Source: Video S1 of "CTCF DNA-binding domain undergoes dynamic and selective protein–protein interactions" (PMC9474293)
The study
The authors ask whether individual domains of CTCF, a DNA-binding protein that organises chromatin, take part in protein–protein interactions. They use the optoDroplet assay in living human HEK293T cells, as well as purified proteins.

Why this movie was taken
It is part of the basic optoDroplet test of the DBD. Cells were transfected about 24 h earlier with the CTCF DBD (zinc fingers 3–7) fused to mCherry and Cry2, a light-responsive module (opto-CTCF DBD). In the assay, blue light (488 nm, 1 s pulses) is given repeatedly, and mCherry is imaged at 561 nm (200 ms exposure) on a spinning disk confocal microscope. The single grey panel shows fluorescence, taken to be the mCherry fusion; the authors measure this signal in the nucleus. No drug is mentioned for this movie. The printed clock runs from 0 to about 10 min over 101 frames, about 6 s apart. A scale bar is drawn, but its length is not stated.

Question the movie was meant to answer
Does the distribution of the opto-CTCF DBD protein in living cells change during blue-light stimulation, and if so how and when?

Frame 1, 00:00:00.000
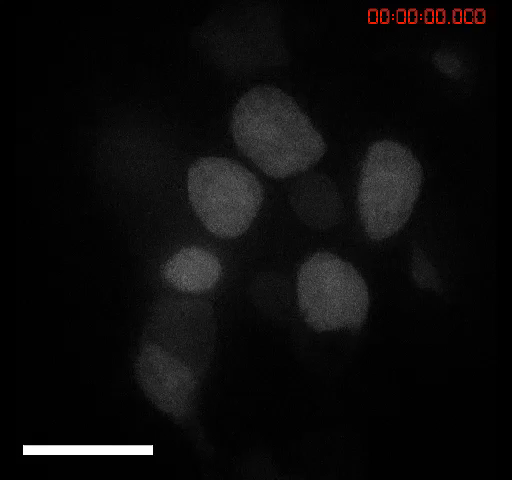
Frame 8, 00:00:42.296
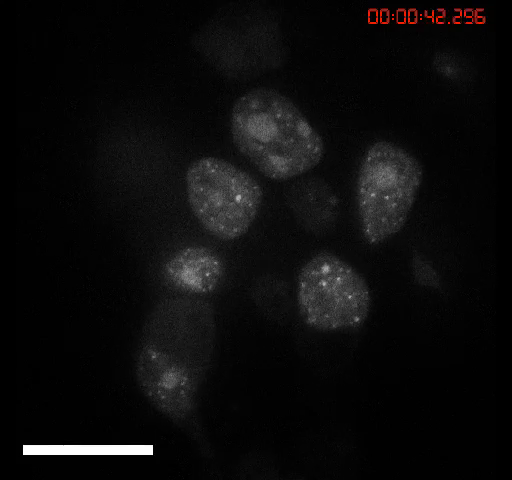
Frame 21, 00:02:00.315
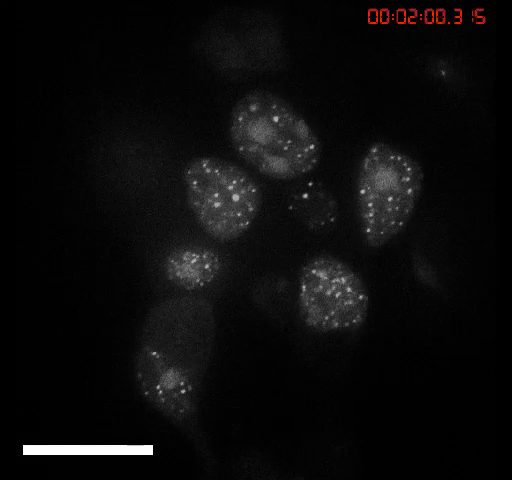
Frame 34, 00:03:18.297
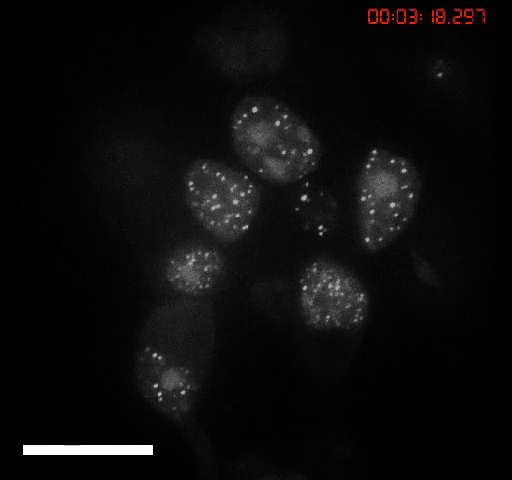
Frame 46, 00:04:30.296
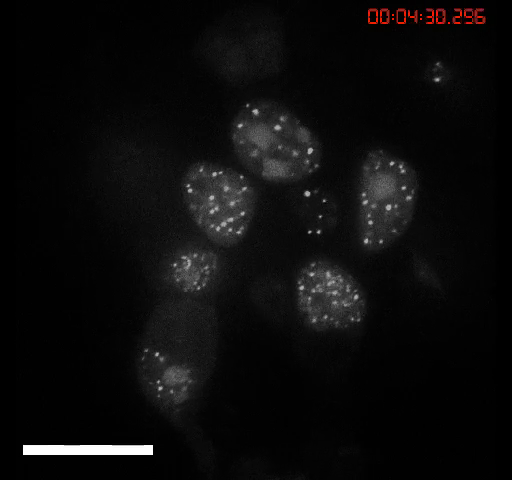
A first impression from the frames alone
Light recruits the DBD fusion to large, presumed nucleolar bodies before most foci appear. Seen: at 0:00 these bodies cannot be told apart from nucleoplasm, neither excluded nor enriched. By 6–12 s they stand out as rounded patches, while the uppermost nucleus has almost no distinct foci. They persist without breaking up. Inference: clustering by Cry2 probably raises the avidity of the basic zinc fingers for rRNA or a nucleolar protein, giving a fast partitioning step distinct from focus nucleation. The background describes redistribution only in general, so a two-step, two-compartment response deserves its own measurement. Nucleolar identity is not marked.

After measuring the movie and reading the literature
Blue light quickly fills nucleolus-like bodies with CTCF zinc-fingers
In 3 of the 7 nuclei measured, blue light made the CTCF DNA-binding domain build up within about 15 seconds in large, nucleolus-like but unmarked bodies, roughly a minute sooner than in the small bright clusters.

No nucleolar marker, RNA-binding mutant, Pol I block or dark reversal is available here, so what follows is a movement shown and a destination inferred.

When blue light hits HEK293T cells carrying the CTCF DNA-binding domain fused to mCherry-Cry2, the protein does two things on different clocks. In 3 of 7 nuclei measured, large rounded bodies stand out by 6–18 s. Their five patches rise from 1.0–1.2 times the local ring to 1.2–1.6 at 12 s and 1.6–2.2 at 54 s. Half-filling takes about 15 s, against 60–75 s for small foci, a gap partly inflated by the detection limit for foci. Whole-nucleus signal holds steady and nucleoplasm dims, so this is redistribution, although gain and loss do not balance in one plane in the uppermost nucleus. The other four nuclei go mainly to foci, barely change, or are too blurred, and one patch was about 2 SD high before light. The first reader's observation therefore holds for the nuclei named, not for all.

Are the bodies nucleoli, and does the DBD take the protein there? The paper's example pictures help. Both mCherry-Cry2 cells shown keep dark nucleolus-like holes at 120 s, whereas 2 of 3 DBD nuclei gain bright bodies. BCL6, YY1 and GATA3 DBDs, one nucleus each, keep a dark body while forming foci. Other CTCF domains mostly do too. DBD nuclei look even before light where the controls have holes, hinting at some prior affinity. So the reader's main refutation, equal filling by Cry2 alone, is not met, on pictures rather than counts.

Other movies are mixed and none shows onset. S2 has a bright body, S3a is unclear, and several S3b nuclei have dark bodies at clock 0, perhaps from hexanediol. Most DBD cells in Figs 2 and 5G show no obvious filling. Avidity is a reasonable cause, but release from DNA would look the same. RNA as partner is a guess: RNA reduces purified DBD droplets.

The paper pictures the end state in Fig 1B, and in Fig 1C apparently this same nucleus, but does not mention nucleoli or plot timing. Among papers opened, BORIS, with near-identical fingers, is nucleolar and CTCF is not; SNAILA needs its fingers for nucleolar enrichment; CTCF binds rDNA. The fast light-triggered filling and its lead over foci are what is left as new. It is a moderately interesting new case of a known kind, and a caution that nucleus-wide cluster measures may mix two compartments.

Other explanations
1) Focus shift, bleaching, compression or scaling, 0.04: against, whole-nucleus signal is steady and nucleoplasm falls as patches rise, and separate cells in Fig 1B end alike. For: uppermost nucleus does not balance in one plane.
2) Cry2 alone or blue light acting on nucleoli, 0.06: against, 2 of 2 mCherry-Cry2 cells shown keep dark bodies at 120 s. For: control is one picture, no movie.
3) Large early or out-of-focus DBD droplets, 0.13: against, 1–3 per nucleus, diffuse, evenly filled, in place while foci stay sharp. For: no marker; the lower nucleus's early body fades.
4) Another pre-existing body or chromatin region, 0.12: against, size and number match the holes in controls. For: no marker.
5) Within the nucleolar reading, light may free the DBD from DNA, or change its partners, rather than raise avidity. Not separable here.

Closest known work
Nearest opened: PMC3139640 (passages read): BORIS/CTCFL, with zinc fingers virtually identical to CTCF, is enriched in nucleoli, including in HEK293T, while CTCF is not. Same: finger family, compartment. Differs: full-length proteins, steady state, no light. 
PMC4507178 (passages read): zinc fingers are needed for nucleolar enrichment of sea-anemone SNAILA in mammalian cells, with fast exchange. Differs: another protein, constitutive.
PMC2993708 (passages read): CTCF binds rDNA and UBF and affects nucleolar number. Differs: no induced bulk accumulation.
PMC11194110 (searched for 'nucleol', no match; abstract opening only otherwise): CTCF fingers mediate clustering and RNA recruitment. Differs: no nucleoli.
PMC4786410 (abstract only): NPM1 joins nucleoli by multivalent R-motif and rRNA contacts. 
PMC11169520 (abstract only): nucleolar material state changed optogenetically.
LEFT AS NEW: rapid light-triggered filling of presumed nucleoli by CTCF fingers 3–7 and its lead over foci.

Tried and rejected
Otsu masks gave a frame-1 ratio near 1.2 in most nuclei, partly because patches sit centrally, so local rings and a same-shape frame-1 null were used. An opened-image map of S3a/S3b gave no clean body contrast, so those movies are judged by eye. In S2 the body reads 57 vs 45 and 46 at two nucleoplasm sites at the start, and 50 vs 41 and 38 at the end. Mid-left and lower nuclei were left out of the half-times because their bodies may be foci; they count against generality. Generic Cry2 behaviour was rejected on the Fig 1B pictures. Searches for light-driven nucleolar entry of Cry2 fusions found no match, in openly licensed papers only.

